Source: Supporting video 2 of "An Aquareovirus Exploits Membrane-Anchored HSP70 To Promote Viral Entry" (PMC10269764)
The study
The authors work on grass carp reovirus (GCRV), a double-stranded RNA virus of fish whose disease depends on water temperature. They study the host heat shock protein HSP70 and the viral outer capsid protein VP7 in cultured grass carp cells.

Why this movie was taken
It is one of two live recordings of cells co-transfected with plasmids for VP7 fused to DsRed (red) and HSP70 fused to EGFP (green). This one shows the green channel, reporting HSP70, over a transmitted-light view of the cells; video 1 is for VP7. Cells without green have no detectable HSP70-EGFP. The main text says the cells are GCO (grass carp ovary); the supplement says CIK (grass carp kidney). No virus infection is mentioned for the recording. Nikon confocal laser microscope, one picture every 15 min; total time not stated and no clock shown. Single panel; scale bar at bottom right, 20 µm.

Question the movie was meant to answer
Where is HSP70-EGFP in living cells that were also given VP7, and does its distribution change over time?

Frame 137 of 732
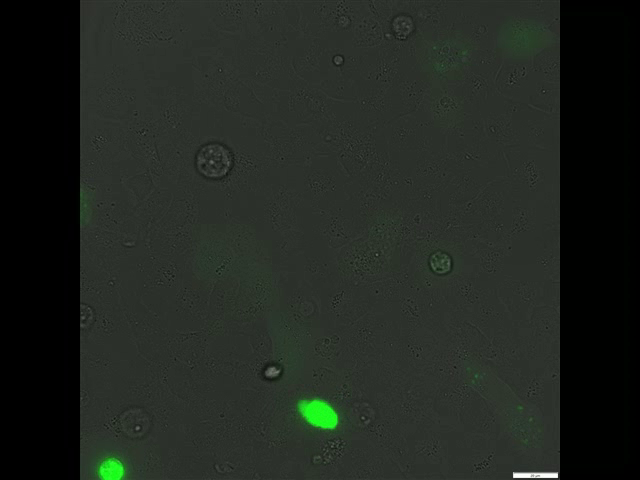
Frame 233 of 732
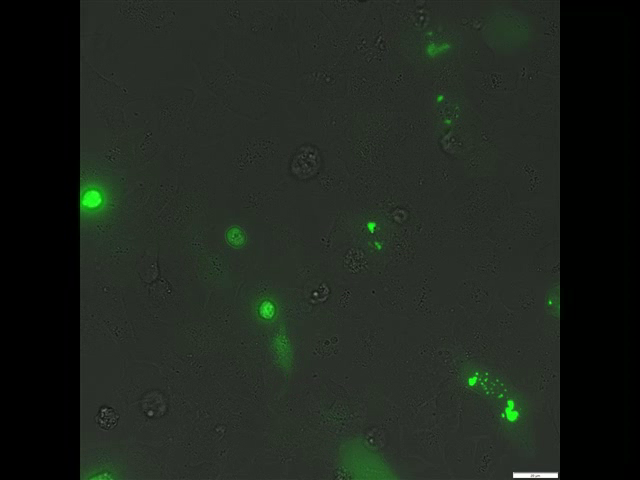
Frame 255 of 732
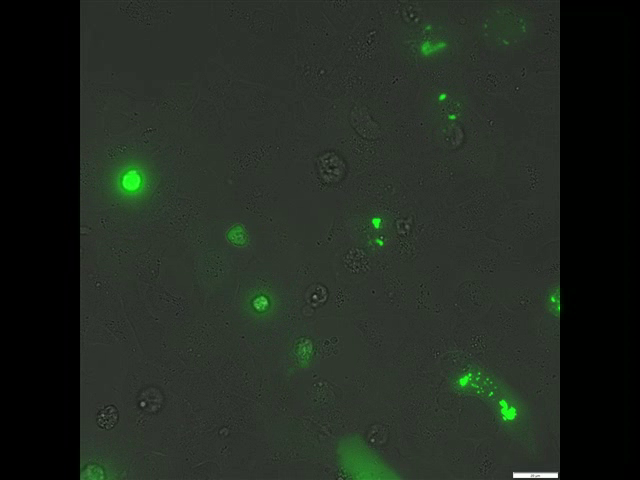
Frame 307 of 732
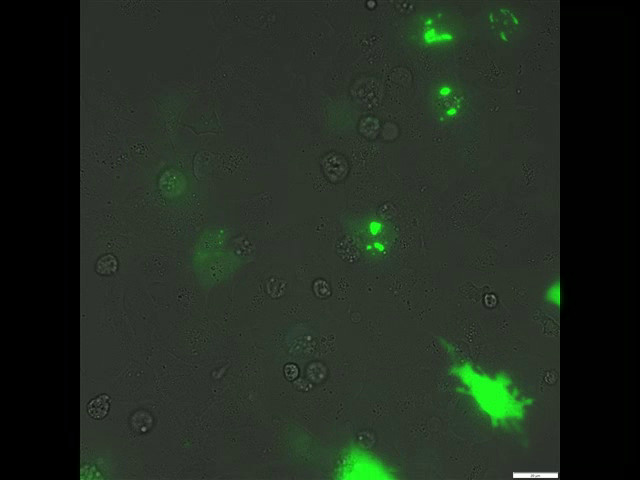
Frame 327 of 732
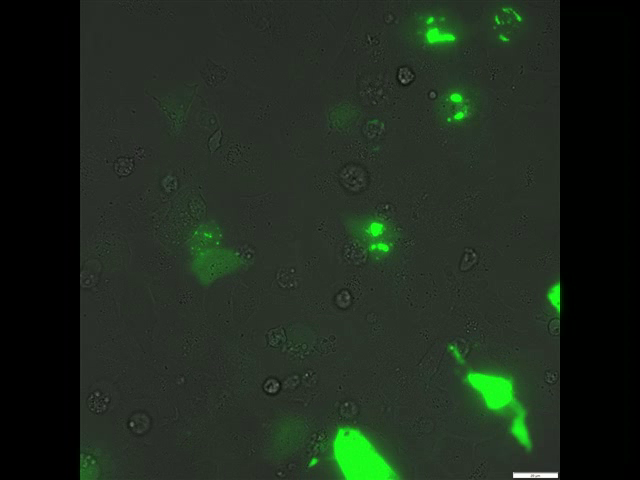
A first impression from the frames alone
The cluster-to-whole-cell switch recurs asynchronously and is often abrupt after a slow rise in diffuse signal. Seen: clusters last for hours, then solid or even signal replaces them over one or a few pictures: 125-137, 167-188, 209-229, 292-307, 349-375, 377-389 and 405-417. In the lower-right, upper-right and central cells diffuse signal climbs around intact clumps first. Inference: slow build-up followed by sudden collapse looks like a threshold (capacity, a stress signal or a death commitment) rather than steady dissociation. The central-row cell was unsaturated, so the switch is not only clipping.

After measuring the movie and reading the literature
Chaperone suddenly leaves viral protein clumps that stay
In seven of nine measured cells of one film, the chaperone HSP70 spread from clumps through the cell within one or two pictures, and in the two cells where the images are clear enough to judge, the clumps of viral coat protein stayed in place as it did so.

What could not be tested comes first: one field, no recording of HSP70 without VP7, no reporter of death or energy state, no check for EGFP cut off HSP70. Cause and mechanism are open.

Cells given both proteins gather HSP70-EGFP and VP7-DsRed in the same clumps. The first reader saw green clumps give way, cell by cell, to whole-cell green. That is confirmed in seven cells; two other measured cells fill gradually. The companion VP7 movie is the same field in step, so each switch can be seen in both colours.

In the two cells where both colours can be judged, the VP7 clumps do not switch. At the left edge, green spots become an even glow between consecutive pictures while VP7 foci are still resolved: green granularity falls 0.42 to 0.09, VP7 0.22 to 0.18. In the lower central-row cell green foci vanish while VP7 foci remain, and the green-per-red slope falls 0.287 to 0.023. Three more cells agree but are clipped: green rises 1.89-, 1.62- and 1.31-fold with VP7 within 3%. Central and uppermost-right are weaker, and projection of a rounding cell is not excluded there.

Against this, green partly re-concentrates over VP7 in the lower central-row cell as it contracts, the left-edge VP7 foci merge one picture later, and a gradual cell reaches a robust z of 5.9, so only fold size separates the classes.

Later, green disappears while VP7 stays: measured cleanly in three of seven (lower-centre, upper-right, central), by eye in two; one loses both colours and one leaves the frame. VP7-only clumps carry almost no green, so bleed-through did not make the clumps. The two gradual cells keep green to the end, but they are late, and a diffuse cell without a switch also loses green, so a commitment to death remains inference.

The reader's threshold idea is only partly supported. A slow rise precedes the switch in lower-right and central, but green off the VP7 foci is flat in left-edge and lower-centre. The central and lower-centre switches lie near file discontinuities, and Fig 5D hour labels fit poorly with 15 min pictures.

The paper reports colocalization and fusion into bigger condensates; an orange-only ball in Fig 5D passes without comment. The nearest precedent is Hsp70 structures in heated fibroblasts, released by ATP and cleared before apoptosis (PMC3526589). What remains new is the live parting of chaperone from a client that stays.

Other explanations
(1) Clipping or projection of a rounding cell over intact green clumps. About 10% for the 2 clear cells, excluded there by unclipped green and resolved VP7 foci; about 25-30% for central and uppermost-right, where green is clipped and rounding follows at once.

(2) Cleavage freeing EGFP from HSP70: about 20%, a sub-case of green release. For: a soluble green product is later lost. Against: nothing direct. Not separable from unbinding in these movies.

(3) Dissolution of the VP7 aggregates: under 5%; VP7 clumps persist in the cells scored.

(4) Focus change or missing time: under 5% for the set, but central lies one picture before the f391 brightness jump, lower-centre is next to a keyframe at f131, and uppermost-right has the lowest step correlation of all (0.16). The left-edge, lower central-row, lower-right and upper-right steps are ordinary (0.24-0.38, median 0.30).

(5) Overflow as VP7 sites fill: fits the 2 gradual cells and part of the rise in lower-right and central; does not fit foci vanishing in one picture.

(6) GFP-fusion or DsRed-tetramer artefact as the reason clumps exist: not excluded; does not by itself explain release.

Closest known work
Nearest: PMC3526589 (opened, passages). In heat-shocked mouse fibroblasts Hsp70.1/Hsc70 sit on insoluble structures, ATP extracts them, and the complexes are disaggregated before heat-induced apoptosis. Same: Hsp70 leaves insoluble structures before death. Left as new: a live two-colour view in which the client, a viral coat protein, stays clumped while HSP70 leaves within a picture.
PMC7722728 (opened): yeast Ssa1-GFP is mobile (about 6 s) inside immobile polyQ condensates; steady exchange, not sudden release.
PMC9379549 (opened): Hsc70 clusters then fibrils are lost in bursts in vitro; there the client is dismantled.
PMC3873573 (opened): dying cells leach cytosol while huntingtin inclusions remain; resembles the aftermath, so that part is a known kind.
PMC10454418 (opened): Ssa1-GFP fusion itself can form deposits; a caution.
PMC10269764 (source, opened): colocalization and coarsening only.

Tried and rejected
Bleed-through: rejected (about 3 grey levels of green on VP7-only clumps). Pure clipping: rejected in 2 unclipped cells only. Splices: step correlation flags only uppermost-right, with central beside the f391 jump. Robust z as a switch detector: dropped, because a gradual cell reaches 5.9. Universality: rejected by 2 gradual cells and the Fig 5D pair. General slow diffuse rise: not supported. Summed green in boxes crossed by neighbours or the frame edge (left-edge, central-row, uppermost-right): not used as evidence of a jump. VP7 granularity is uninformative in lower-centre, lower-right, upper-right and central, where VP7 is saturated (0.01-0.06 throughout).

